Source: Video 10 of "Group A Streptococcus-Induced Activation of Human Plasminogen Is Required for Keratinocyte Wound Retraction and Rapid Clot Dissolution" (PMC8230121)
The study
The authors use live imaging to follow a skin-trophic invasive GAS strain, AP53R+S-, on scratch-wounded human keratinocyte layers and on fibrin clots. They ask what two bacterial factors do there: PAM, a surface protein that binds plasminogen, and streptokinase (SK), a secreted protein that activates it to the protease plasmin.

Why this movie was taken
It is the mutant test in the clot-only model, with no keratinocytes. The clot, made in an imaging dish from human fibrinogen and thrombin, was given AP53R+S-/ΔSK, an isogenic strain lacking streptokinase. The general method adds bacteria with plasminogen; the text available does not restate this for this movie. Left panel: grey transmitted-light view, showing bacteria. Right panel: green, DyLight 488 labelling the fibrin, same field. 60x objective, one image every 10 min for 10 h; printed clock 0 to 600 min. Scale bars 50 µm.

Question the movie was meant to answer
What happens to the labelled fibrin and to the bacteria over 10 h when the bacteria lack streptokinase?

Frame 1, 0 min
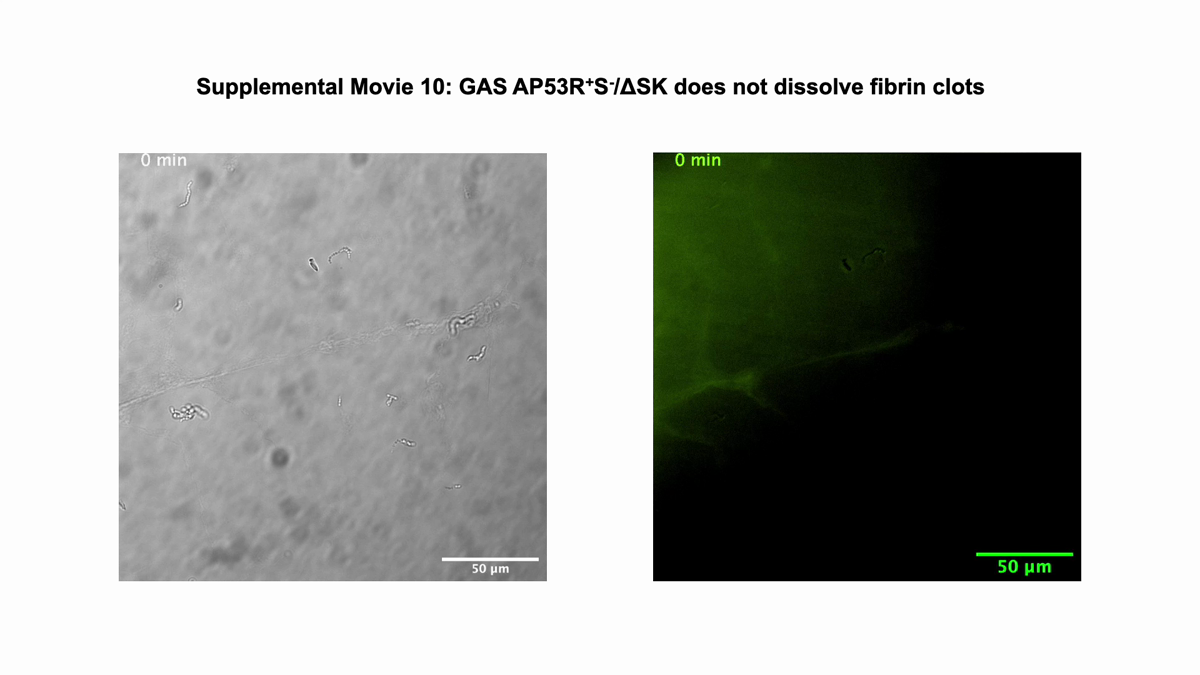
Fibrin here is already a clot: thrombin has cut fibrinogen into monomers that polymerise into a mesh, and the DyLight 488 label shows where that mesh can be seen. In tissue, such a mesh seals wounds and can trap bacteria, until plasmin cuts its fibres into soluble fragments. Plasmin comes from inactive plasminogen, and GAS normally exploits this: PAM holds plasminogen on the bacterial surface, and secreted streptokinase converts it to plasmin there [PMC7948469]. This strain lacks streptokinase, so it should still capture any plasminogen supplied but has lost its own activator. With no keratinocytes present to contribute host activators, the test is whether the bacteria can open the clot by other means.

At the start the fibrin shows as a diffuse sheet crossed by a brighter, branching ridge, probably where fibres are bundled or folded; the ridge also shows in transmitted light. Beyond the ridge the signal falls to nothing, but this first image is very dim, so that boundary may be the limit of detection and not the edge of the clot. The bacteria are sparse short chains and small clumps. A few appear as dark silhouettes against the fibrin, which may be displaced label or simply refraction by the cells, so this is not evidence of digestion.

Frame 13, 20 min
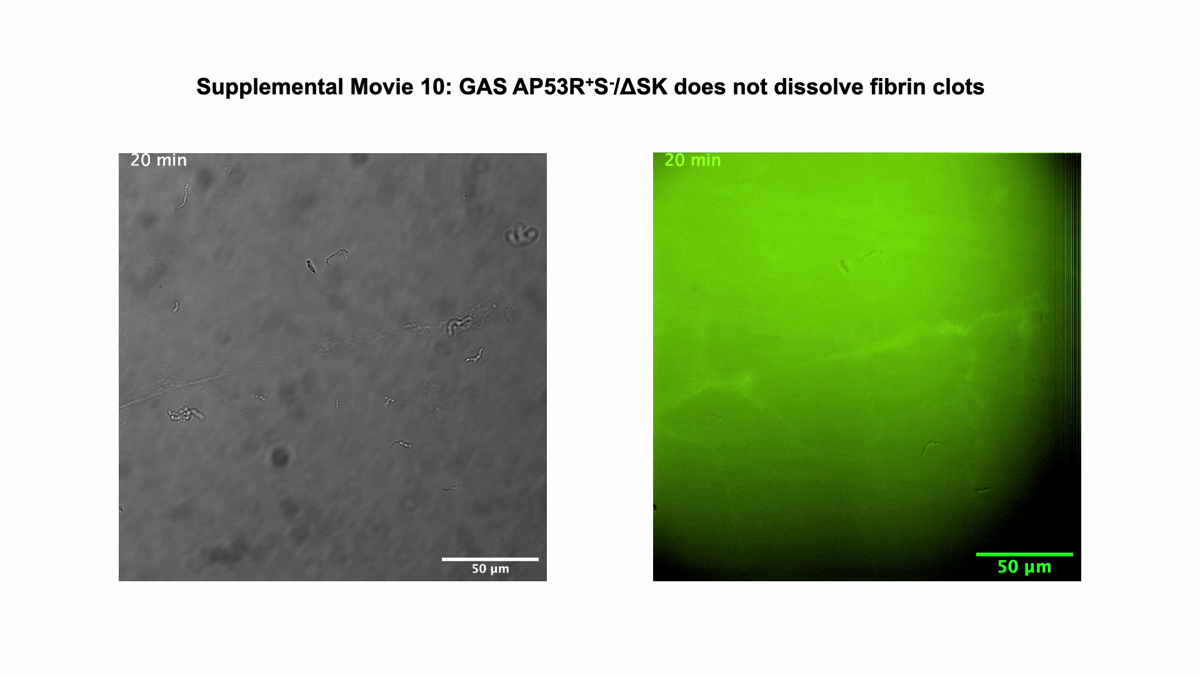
The fibrin mesh remains intact through the first 20 min. Labelled signal now spans both sides of the ridge, so the ridge is a fold or bundle within a wider fibrin layer, much of which was too dim to register at 0 min. The brightening occurred by 10 min and coincided with darkening of the transmitted-light view, so it probably reflects changed illumination or exposure, not new polymerisation. The dimming by 20 min removes nearly the same amount of signal from bright and dim regions, which fits a changed background level; bleaching would take most from the brightest fibrin, and digestion would weaken the ridge, which stands out as before.

The ridge keeps its branches, and most GAS chains hold their places, probably resting on or held by the mesh. Out-of-focus clumps turn up in different places at 10 and 20 min, consistent with these non-motile bacteria drifting in the fluid. One short chain, about 5 µm long, has newly settled below the left part of the ridge by 20 min. Clear chain growth is not yet visible, and it is too early to judge the mutant, since even activator-driven lysis may need longer.

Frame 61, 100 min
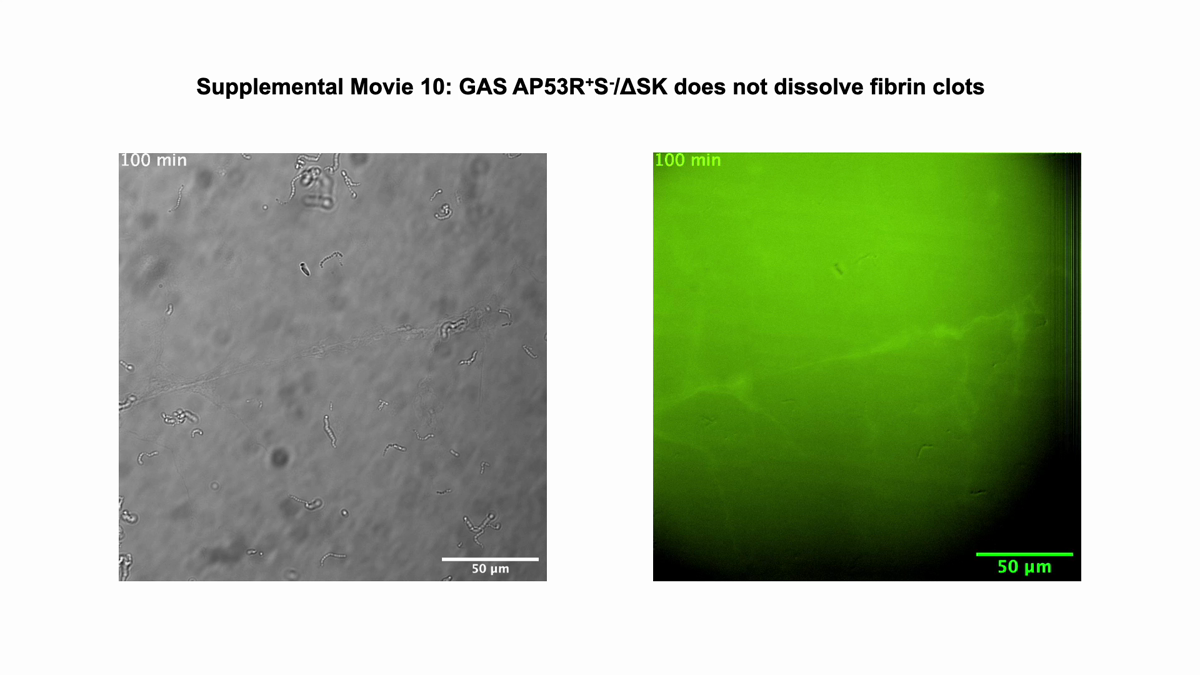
The fibrin mesh still shows no lysis at 100 min. The ridge keeps its course, branches and contrast, and the fine strands below it, which look somewhat clearer, are continuous. This fits captured plasminogen staying inactive, but it is not yet decisive: in the paper's clot movie with the streptokinase-producing parent and plasminogen, most fibrin contrast also remains at 100 min.

Some settled GAS are growing. The chain that landed below the left part of the ridge by 20 min stays there and lengthens from about 5 to 9 µm, as expected when cells divide without separating. Other newcomers settle, shift or vanish between images, so arrival also raises the numbers. By contrast, several chains present from the start, including an arched one above the ridge and another well below its right part, keep the same length for 100 min. They may be dead, or held in a non-growing state: in other work, GAS enmeshed in fibrin stayed viable without visible division [PMC11792473].

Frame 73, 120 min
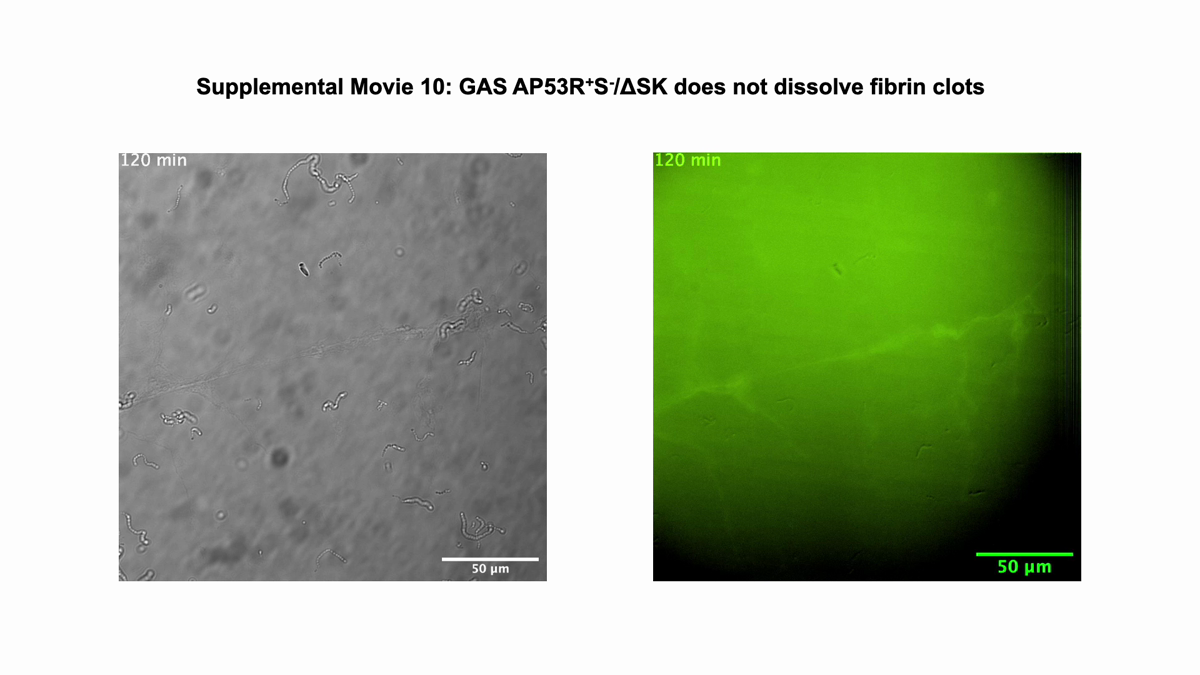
The fibrin mesh stays intact through two hours, with the ridge, its branches and the finer strands below it all still continuous. This interval begins to separate the mutant from its parent. In the paper's clot movie with the streptokinase-producing parent and plasminogen, about half the fibrin contrast is gone by 120 min, and strands fade across the whole field together instead of opening as pits around bacteria. The ridge, which has lost no contrast here, is therefore a better gauge of plasmin than the outlines of single chains.

The mobile GAS are still being exchanged. One mid-field chain is gone by 110 min, a larger one takes a place nearby, and that one is also gone by 120 min. Near the lower edge, a V-shaped chain opens into a U and then coils without leaving its spot, probably a flexible chain held at one point and bent by fluid. The settled chain below the left part of the ridge lengthens further, so division continues on the clot, while the arched chains present from the start still do not grow.

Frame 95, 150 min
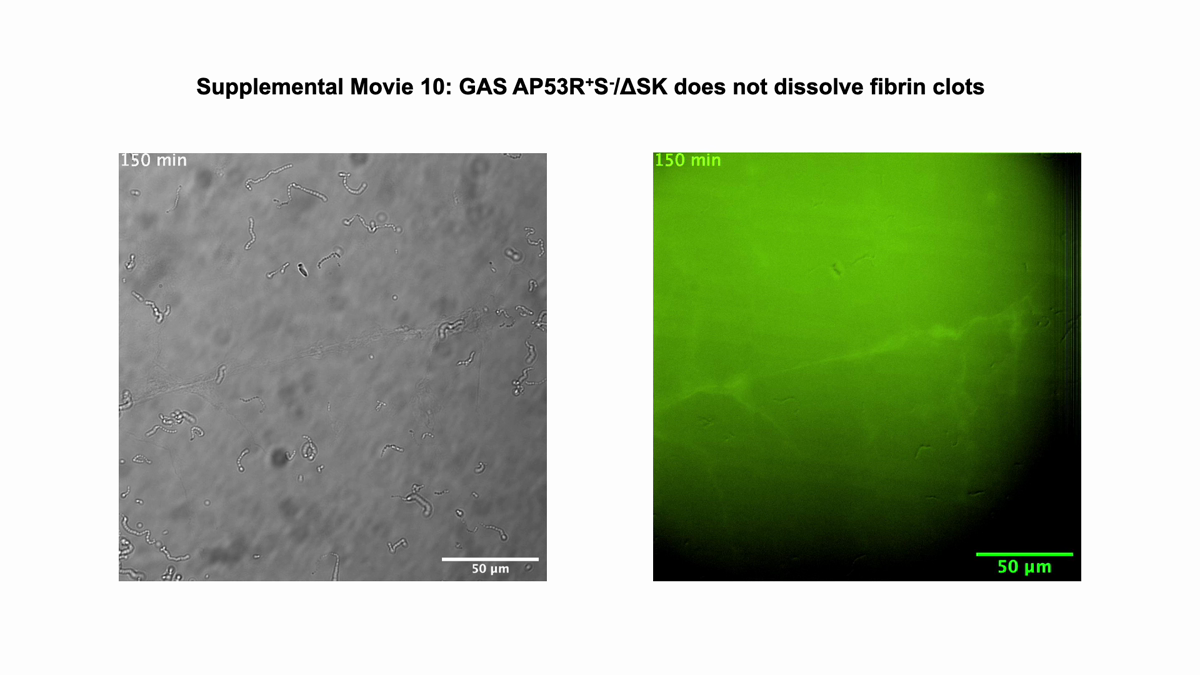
The fibrin mesh remains unlysed at 150 min, past the time at which the parent strain with plasminogen has removed its fibrin strands in the paper's matching clot movie (about 130 to 140 min). Here the ridge keeps its contrast and its branches. The two clots differ in texture and the parent had more bacteria when its clot failed, so the comparison is strong but not exact. It fits captured plasminogen staying inactive without streptokinase. One clump beside the ridge leaves while its neighbour stays, and the ridge shows no gap where it had been.

The GAS are now clearly denser at the clot, with many more chains in focus than at 120 min. Settling contributes, since positions reshuffle between images, but the long-settled chain below the left part of the ridge adds new cells in place, reaching about 13 µm by 130 min. Its silhouette on the fibrin lengthens with the chain and stays just as narrow, so the shadow tracks the cells and not a zone of digestion. The coiled chain near the lower edge uncoils by 130 min and is no longer recognisable there at 150 min, so its hold was probably weak.

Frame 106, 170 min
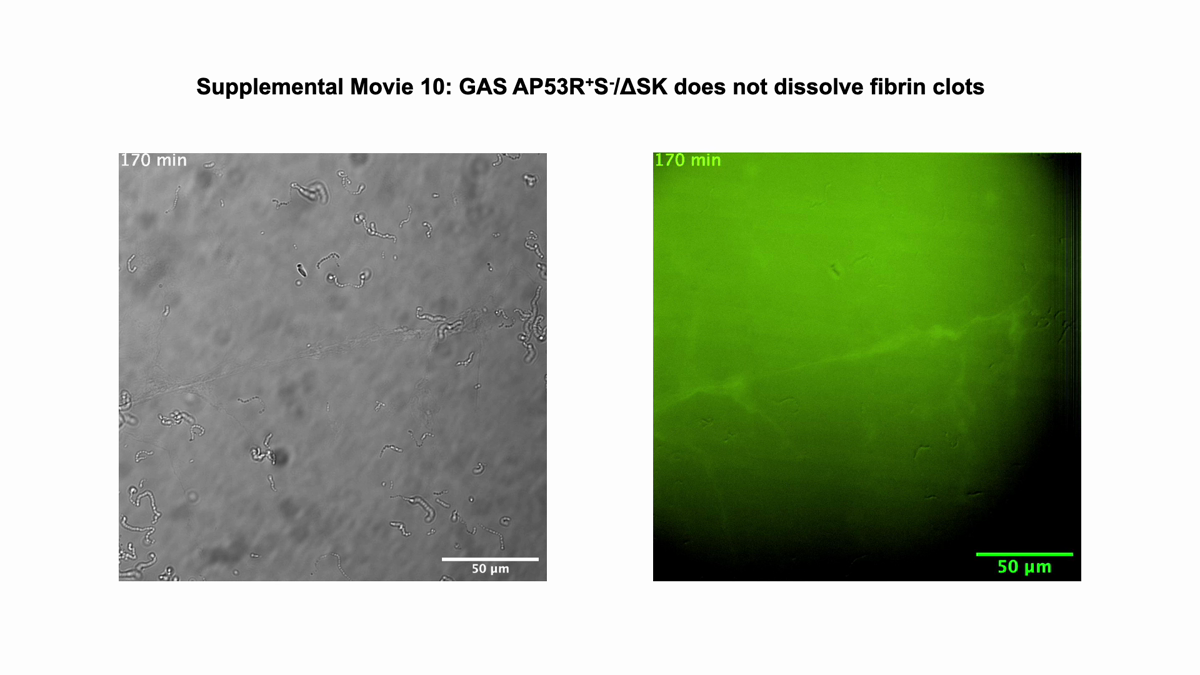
The fibrin mesh still resists the bacteria at 170 min. Its ridge and side branches remain continuous and keep their contrast, even where GAS are now crowding against the right-hand part of the ridge. A chain has joined the resident clump there by 160 min and remains beside it at 170 min, and a larger tangle gathers farther along, near the field edge. Contact and crowding thus still yield no detectable plasmin activity, as expected if captured plasminogen stays inactive.

Much of the visible change is turnover: a chain at the left part of the ridge and another above it are gone by 170 min, while new clumps settle near the top and in mid-field. Slower growth continues beneath it. The settled chain below the left part of the ridge is now about 20 µm long and arched, and its string of cells in transmitted light matches the curved silhouette, so it has lengthened by division without separation as well as bending. Chains present from the start keep their places and lengths.

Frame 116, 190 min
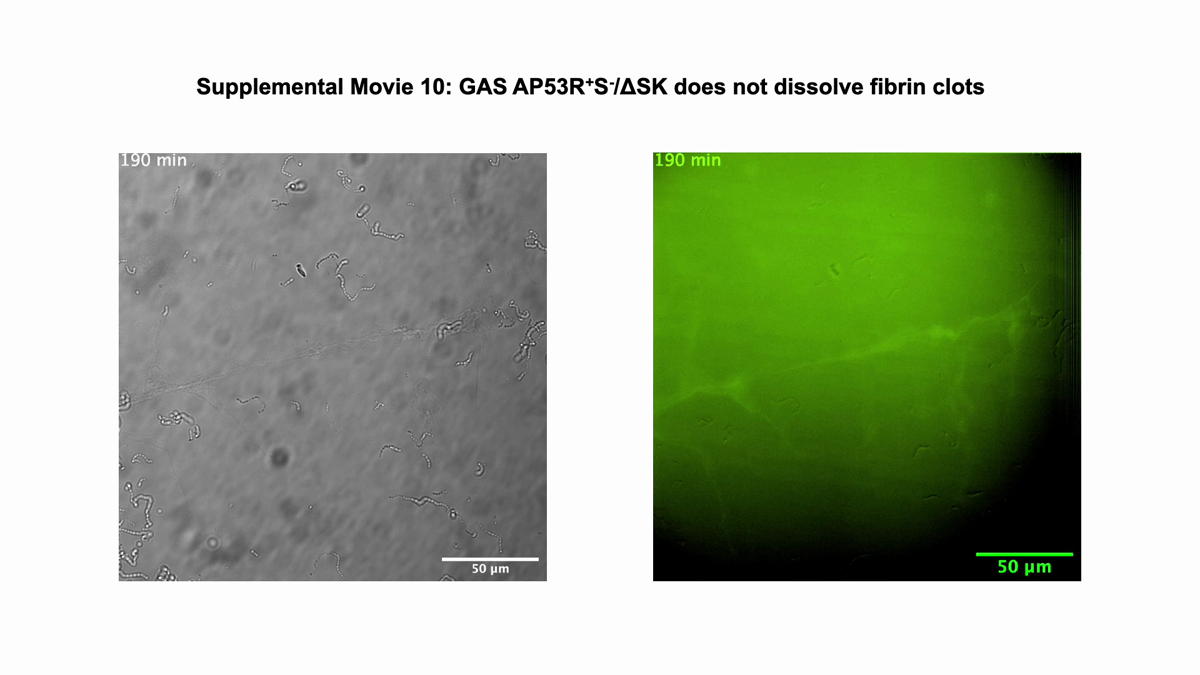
The fibrin mesh stays whole through 190 min, and it now passes a test from bacteria that leave. The chain that had joined the clump on the right part of the ridge is gone by 180 min, and the nearby tangle at the field edge has thinned, yet the fibrin they lay against shows no gap. The fine branch at lower left is easier to see, probably from focus or less haze; it too is unbroken. Captured plasminogen, if supplied, still appears to stay inactive without streptokinase.

The GAS show no net rise over this interval, because departures offset growth: the mid-field clump below the ridge also leaves by 180 min. A chain hanging above the ridge from an older arched resident spreads out and casts a faint silhouette at once, favouring an optical shadow over digestion. The settled chain below the left part of the ridge remains in place as a single arched string of cells, several times its length at settling, with no cleared fibrin around it.

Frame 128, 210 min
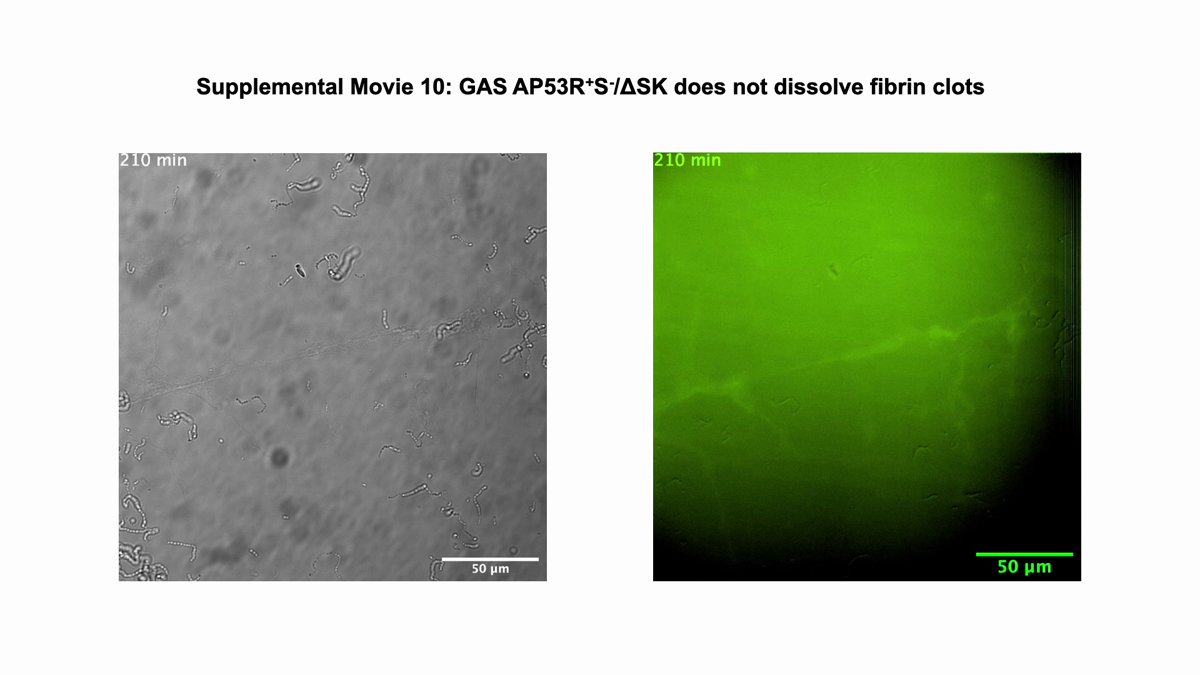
The fibrin mesh remains unlysed at 210 min: the ridge and its branches are continuous, and the fibrin around the oldest resident silhouettes has not opened. A chain above the ridge adds another check. It holds its shape through 200 min, but by 210 min much of it is gone or displaced, replaced by a thick, blurred clump probably lying above the fibrin plane. Its faint silhouette fades and leaves no visible pit, as expected of an optical shadow rather than digestion.

The GAS now gather most strongly at the lower-left corner, where a large clump appears by 200 min and becomes a denser tangle by 210 min. Such a jump is too fast for division alone, so chains probably settle and catch on one another, although growth may add to it. Fibrin there is too dimly lit to judge lysis. Near the top, clumps elongate or rearrange into curved chains, while several residents below the ridge stay put without clear further lengthening.

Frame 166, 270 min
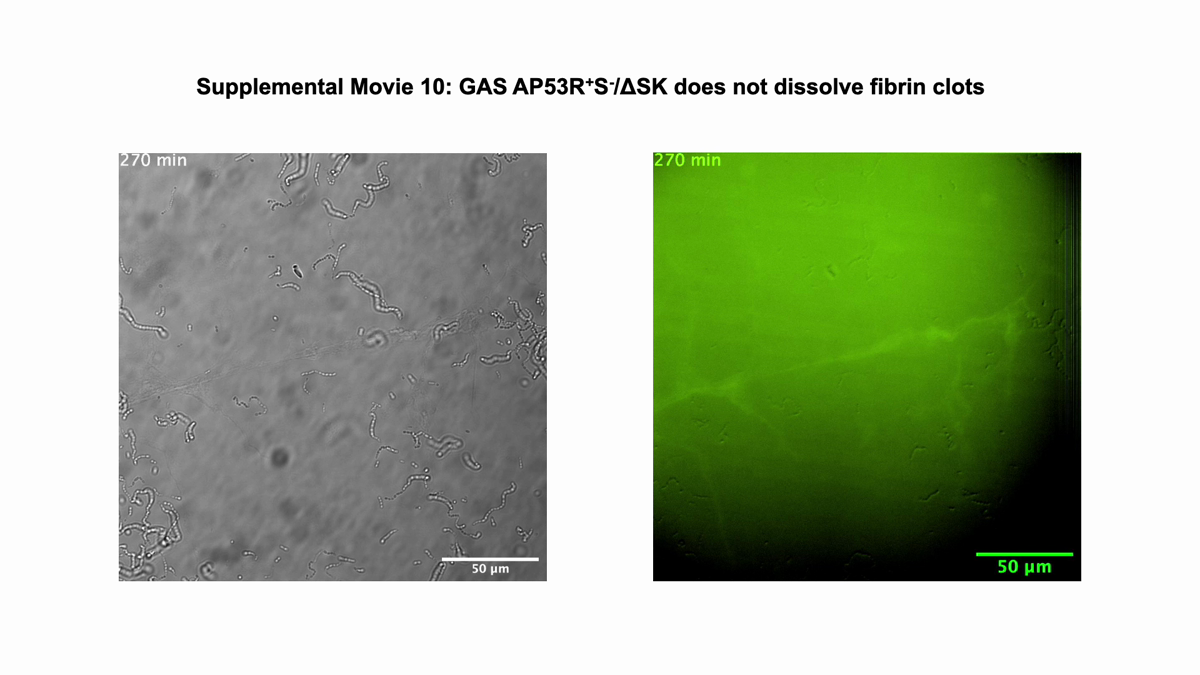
The fibrin mesh remains unlysed at 270 min while its bacterial load clearly rises. The ridge, its side branches and the fine lower-left strand keep their courses, and long-resident silhouettes do not widen into pits. A chain touching the middle of the ridge has gone, leaving no notch, and a blurred coil now lies nearby, probably above the fibrin. More bacteria at the clot therefore still do not make up for the missing activator.

The GAS now form longer chains and larger tangles. The thick clump above the ridge draws into a compact coil by 220 min, stays there until about 240 min, then opens by 250 min and extends into a zigzag chain roughly 40 µm long by 260 min. That fast phase is probably mostly unfolding, though so long a chain implies many earlier divisions without separation. Tangles at lower left and at the ridge's right end also spread or thicken, while another long chain arrives at the left edge, so growth and settling probably both contribute.

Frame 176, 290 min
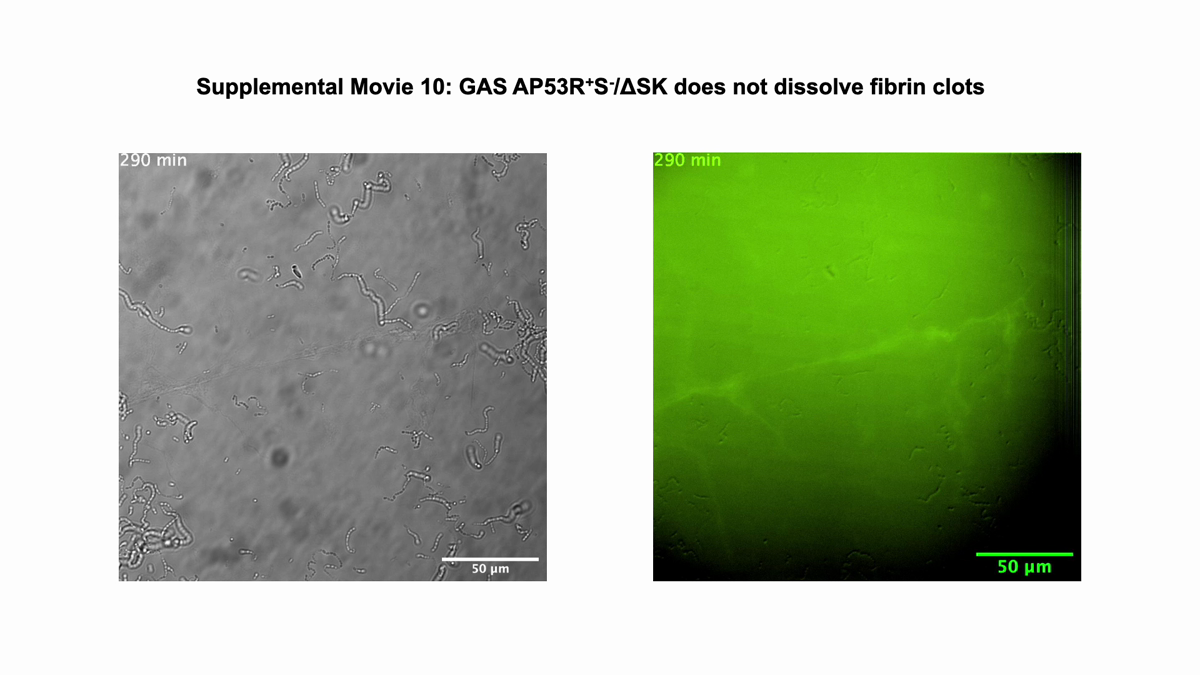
The fibrin mesh remains unlysed at 290 min, even though more chain length now lies close to it. The ridge and its branches stay continuous, and the older silhouettes do not open. The zigzag chain above the ridge casts a sharper, thin silhouette as more of it comes into focus, and a straight chain that appears beside it by 290 min shadows the fibrin at once. This again points to an optical shadow rather than digestion, consistent with any captured plasminogen staying inactive.

The GAS chains are mostly changing shape and trading places. The zigzag chain thins and bends at a sharp corner, while the left-edge chain reaches roughly 12 µm farther into the field in two similar steps, by 280 and by 290 min. Both probably straighten or settle from thicker, folded or defocused stretches; the left chain may also slide in from outside, so its reach does not measure growth. The coil near the ridge leaves by 280 min without exposing a notch, and the lower-left tangle persists.

